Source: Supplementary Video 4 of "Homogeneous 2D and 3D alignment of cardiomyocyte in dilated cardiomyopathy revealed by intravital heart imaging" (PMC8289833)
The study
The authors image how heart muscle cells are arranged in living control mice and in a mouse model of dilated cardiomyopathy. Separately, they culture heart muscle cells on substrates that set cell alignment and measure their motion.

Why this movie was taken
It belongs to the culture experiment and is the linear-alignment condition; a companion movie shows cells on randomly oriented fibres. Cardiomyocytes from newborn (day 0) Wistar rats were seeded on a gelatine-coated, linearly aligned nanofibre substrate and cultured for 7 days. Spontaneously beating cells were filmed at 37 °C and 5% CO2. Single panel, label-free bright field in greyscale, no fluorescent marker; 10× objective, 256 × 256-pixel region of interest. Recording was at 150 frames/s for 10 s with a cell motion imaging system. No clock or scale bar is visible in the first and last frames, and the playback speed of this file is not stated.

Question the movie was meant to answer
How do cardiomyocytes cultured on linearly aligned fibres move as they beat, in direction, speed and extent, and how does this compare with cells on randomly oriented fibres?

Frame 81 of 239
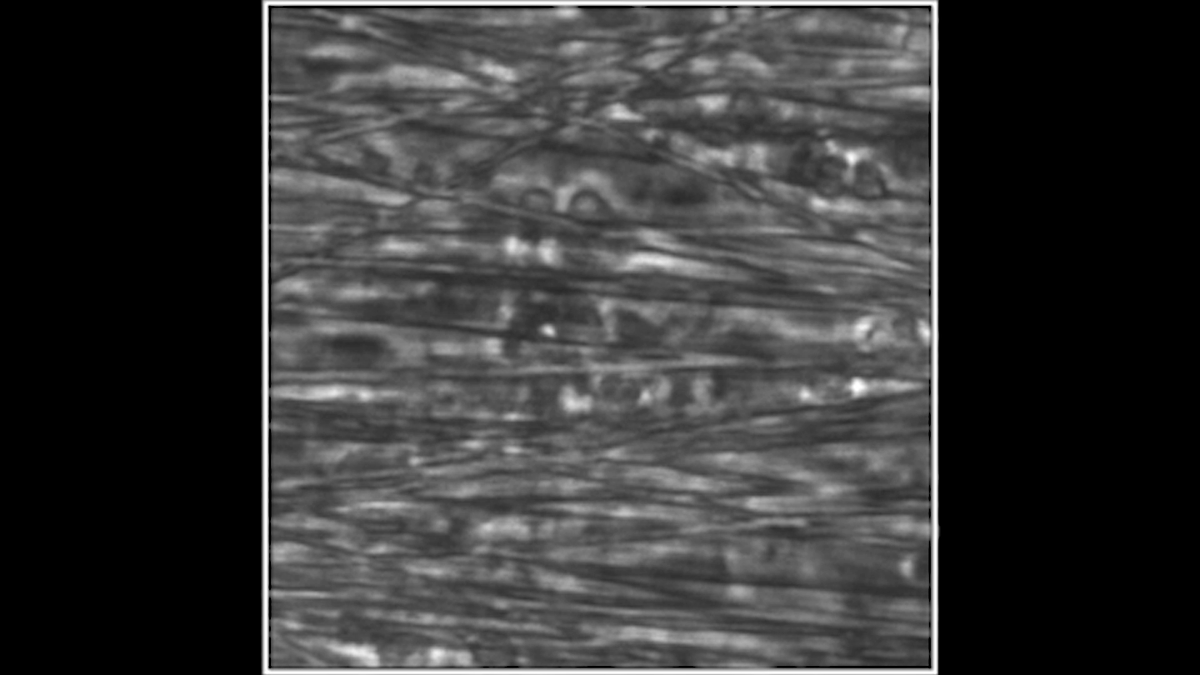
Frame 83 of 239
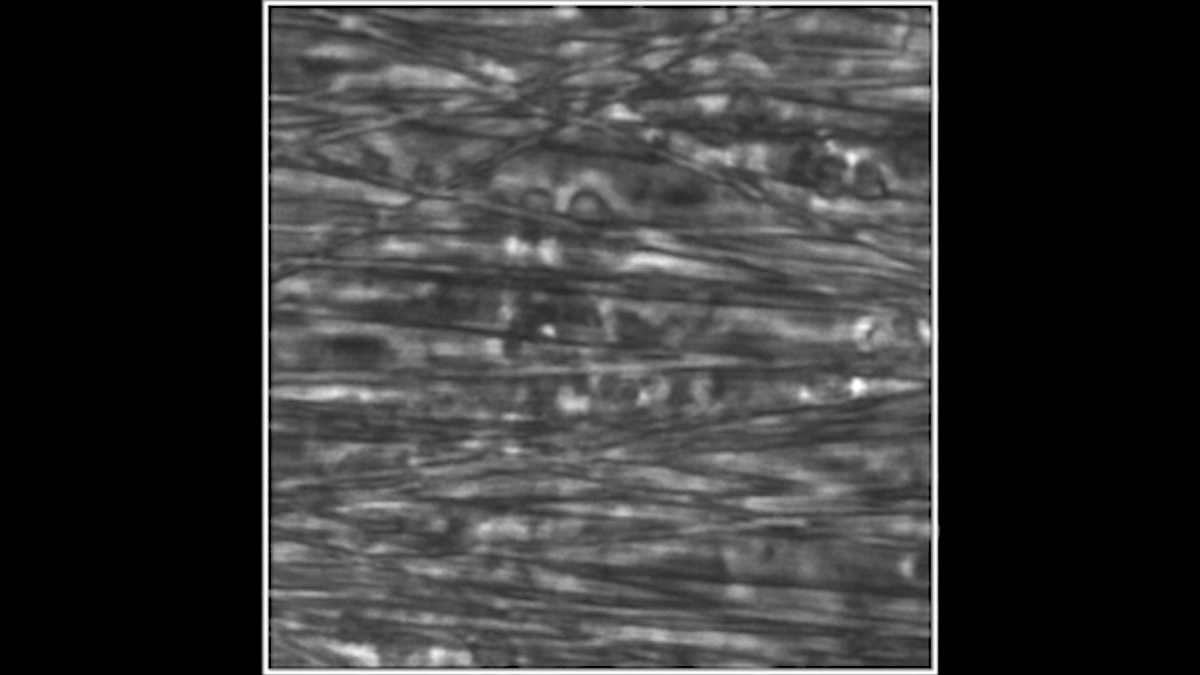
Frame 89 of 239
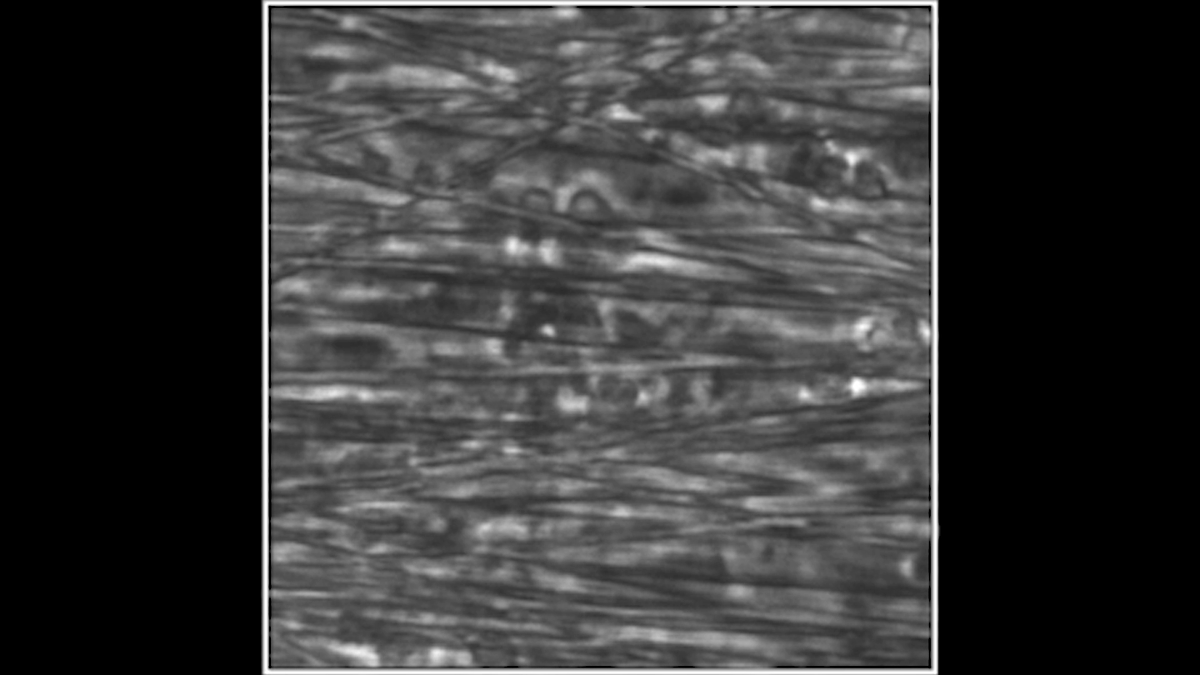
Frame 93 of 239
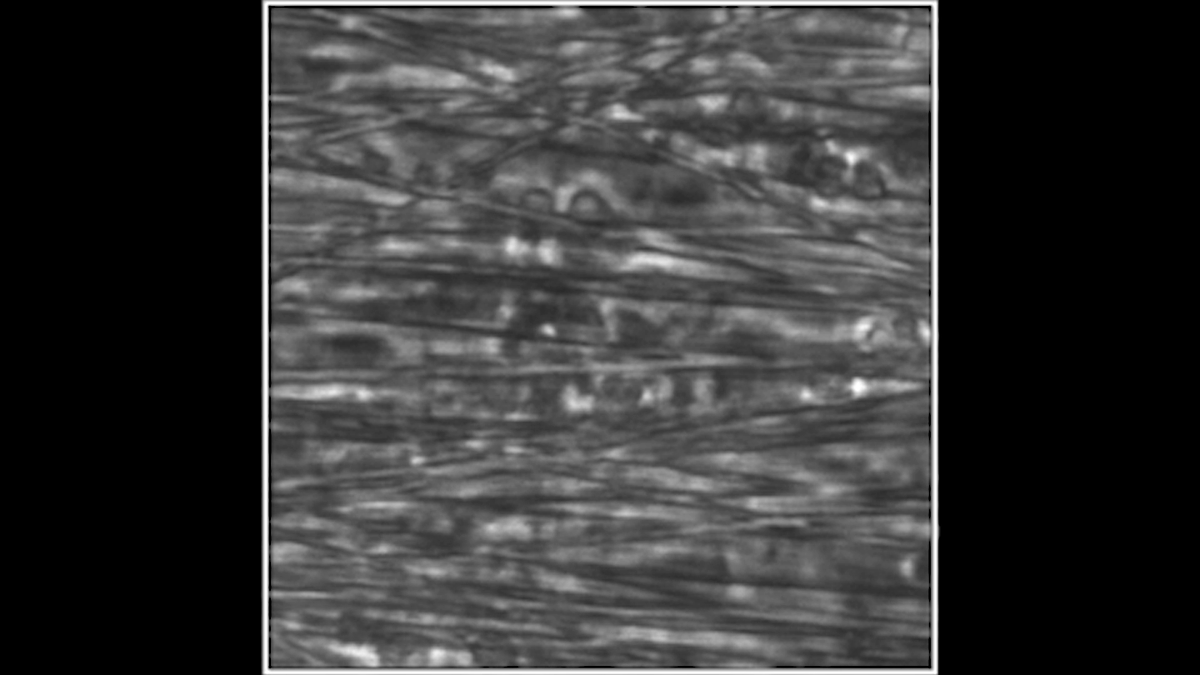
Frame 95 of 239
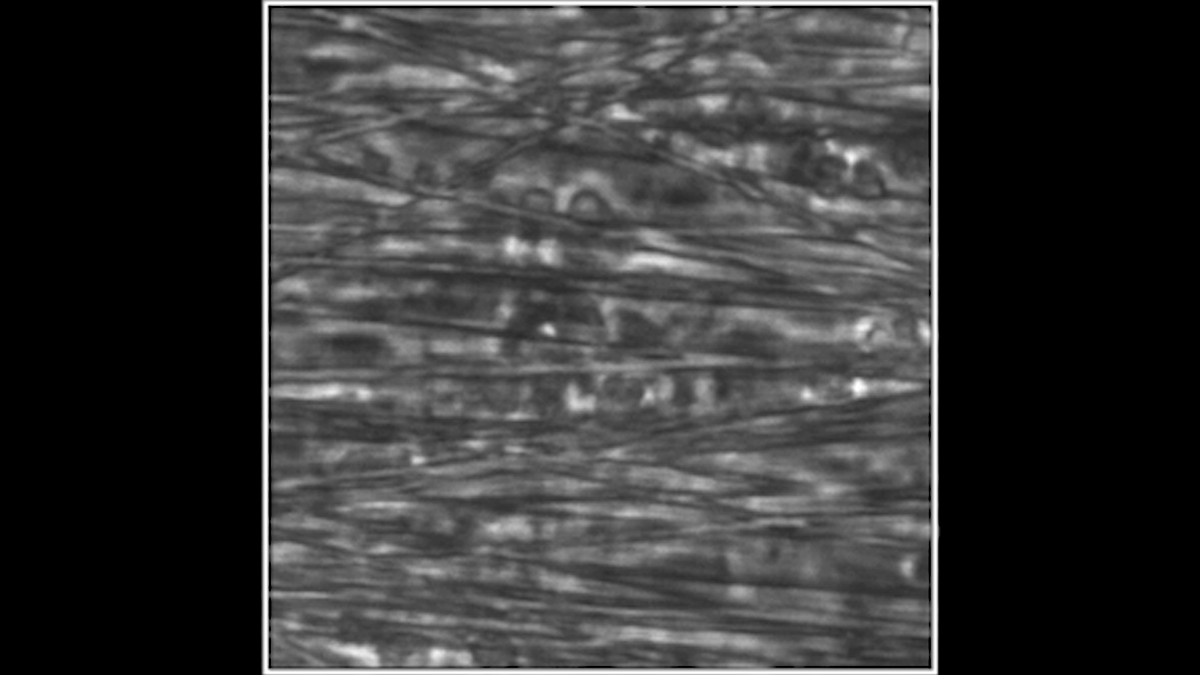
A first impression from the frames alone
Shortening segments stretch their in-line neighbours during the same beat. At peak the two ends of one stretch close in by about 5%. The refractile edge and rounded body are carried almost as a unit, and the material beyond them lengthens. Cells across the fibre move the opposite way, so the motion converges on local still points and is not a uniform shift along the fibres. The same segments shorten and lengthen in both beats. Aligned cells therefore do not all shorten equally. The stretched part could be a fibroblast, a weaker or later-activated myocyte, or passive matrix. If so, displacement along the axis (a motion-vector readout) would overstate how much of the tissue is actively contracting. The converging motion is seen; which cells drive it is inferred.

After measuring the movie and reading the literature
Beating heart cells stretch their in-line neighbours
In one field of rat heart cells lined up along fibres, part of a strip shortens by about 7% at each of two beats while the material next to it along the fibre lengthens by 2–5%, so the strip as a whole barely shortens; the same kind of mechanical competition has been described for heart cells on stiff surfaces.

The cause cannot be tested here: there is no force, calcium or cell-type label. What can be measured is length change, in one field and two beats.

Heart cells on these aligned fibres do not shorten as one block. Along a mid-field strip, one stretch shortens by 7.1-7.7% at peak. A refractile edge and rounded body next to it move 7-8 px left, and the material beyond lengthens by 2-5% per segment, about 6 px over 198 px. The far left moves the other way. The ends of the tracked strip approach by only about 2 px in 534, so its parts mostly exchange length. Both beats agree. Across the moving zone, 13 of 14 separate rows contain both a shortening and a lengthening stretch in both beats, against 0 of 14 between rest periods; one row, y=260, shows only shortening.

Drift, moderate defocus and still streaks among moving cells do not produce this. Synthetic uniform shortening is recovered in the strip, and the map then shows no false stretch above 1%, with or without overlaid still streaks. Strong blur can give 1-2% in single segments. Very large local strains in the map may be mismatches, and two segments near the body change sign within the beat.

The simplest account, inferred, is that in a chain held at both ends strong parts shorten by lengthening weaker or passive ones. Late activation is unlikely but not excluded at about 30 distinct images/s. Whether the lengthened material is weak myocyte, fibroblast or matrix is open. The reader's observation stands, with larger shortening and only approximate rigidity of edge and body. The interpretation is partly supported.

The reader's warning about motion readouts has some support in this field: among the fastest fifth of windows 48% are stretched and 43% shortened, and speed and strain are nearly unrelated (r=0.08, 610 overlapping windows). I did not reanalyse the paper's own velocity data.

The random-fibre movie, one field, also has coexisting shortening and stretch at smaller amplitude, so coexistence is not confined to the aligned field.

The source paper plots bidirectional motion (Fig. 4c) and fast and slow regions (Fig. 5d) and speaks of converging forces; I found no strain map or statement about stretched neighbours. The nearest paper opened, on monolayers on rigid surfaces, has a model in which weaker adjacent cells are stretched; a motion-vector study suggests passive stretch of a sheet's centre; sarcomeres on stiff gels compete similarly. What is left as new is a measured example on aligned fibres, useful as a caution.

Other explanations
1. Focus or refraction change: about 5%. For: the refractile edge also moves about 2 px sideways and changes brightness; strong blur alone can give 1-2% in single segments. Against: blur does not reproduce the pattern, four template sizes agree, and displacement falls off steadily over about 200 px.
2. Uniform shift or drift: under 1%. Opposite displacements in one frame; rest frames agree; 0 of 14 rest rows.
3. Tracking bias from still streaks among moving cells: about 3%. A synthetic overlay gave no false stretch above 1%; real overlap may be worse than this model, so large local values are not trusted.
4. Later-activated myocyte: about 10%. Conduction would cross this small field in about 1 ms or less if cells are coupled (established knowledge; 0.19-0.23 m/s reported for hiPSC sheets), and the four segments right of the body show no resolved shortening phase at 33 ms sampling. An uncoupled cell is not excluded.
5. Weak myocyte versus fibroblast versus passive matrix: cannot be separated without labels.
6. Random sarcomere yielding: about 5% at this scale; published behaviour is largely stochastic from beat to beat, whereas this repeats, though over only two beats.

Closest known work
Nearest: PMC9299844 (passages opened), J Physiol 2021, hiPSC cardiomyocyte monolayers on rigid surfaces. Same: marked cell-to-cell heterogeneity of motion within one beat despite uniform action potentials; its model of linear arrays says cells with high calcium shorten while adjacent cells with lower calcium are stretched. Differs: human cells, not aligned nanofibre; the stretch statement read is from the model. Left as new here: only measured segment strains on aligned fibres in one rat field, and their lack of relation to speed.
PMC7511828 (passages opened): hiPSC sheets by motion vectors; suggests the central region may be passively stretched. Differs: mm-scale, unaligned, no segment strain in the passages read.
PMC13574337 (passages opened): sarcomeres on stiffer gels compete in a tug-of-war and some lengthen beyond rest; same principle one scale down, largely stochastic between beats.
PMC6189938 (passages opened): aligned versus random nanofibres, AFM deflection; no strain map in the passages read.
PMC9541716 (passages opened): externally applied stretch; a different phenomenon.
PMC3984432 (not opened; abstract only): image correlation of single beating cells.

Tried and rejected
Dense optical-flow strain was dropped as the main measure: speckled, since streaks parallel to the motion carry little axial information. The first speed-strain test used a smoothed map (37% stretched, 37% shortened in the top fifth); it was replaced by line fits to windows that passed quality checks (48% and 43%). Defocus, drift, template size and overlay of still streaks were tested as causes. Onset order was not attempted: about 30 distinct images/s is too slow. Linear versus random amplitude is not claimed: one field each.

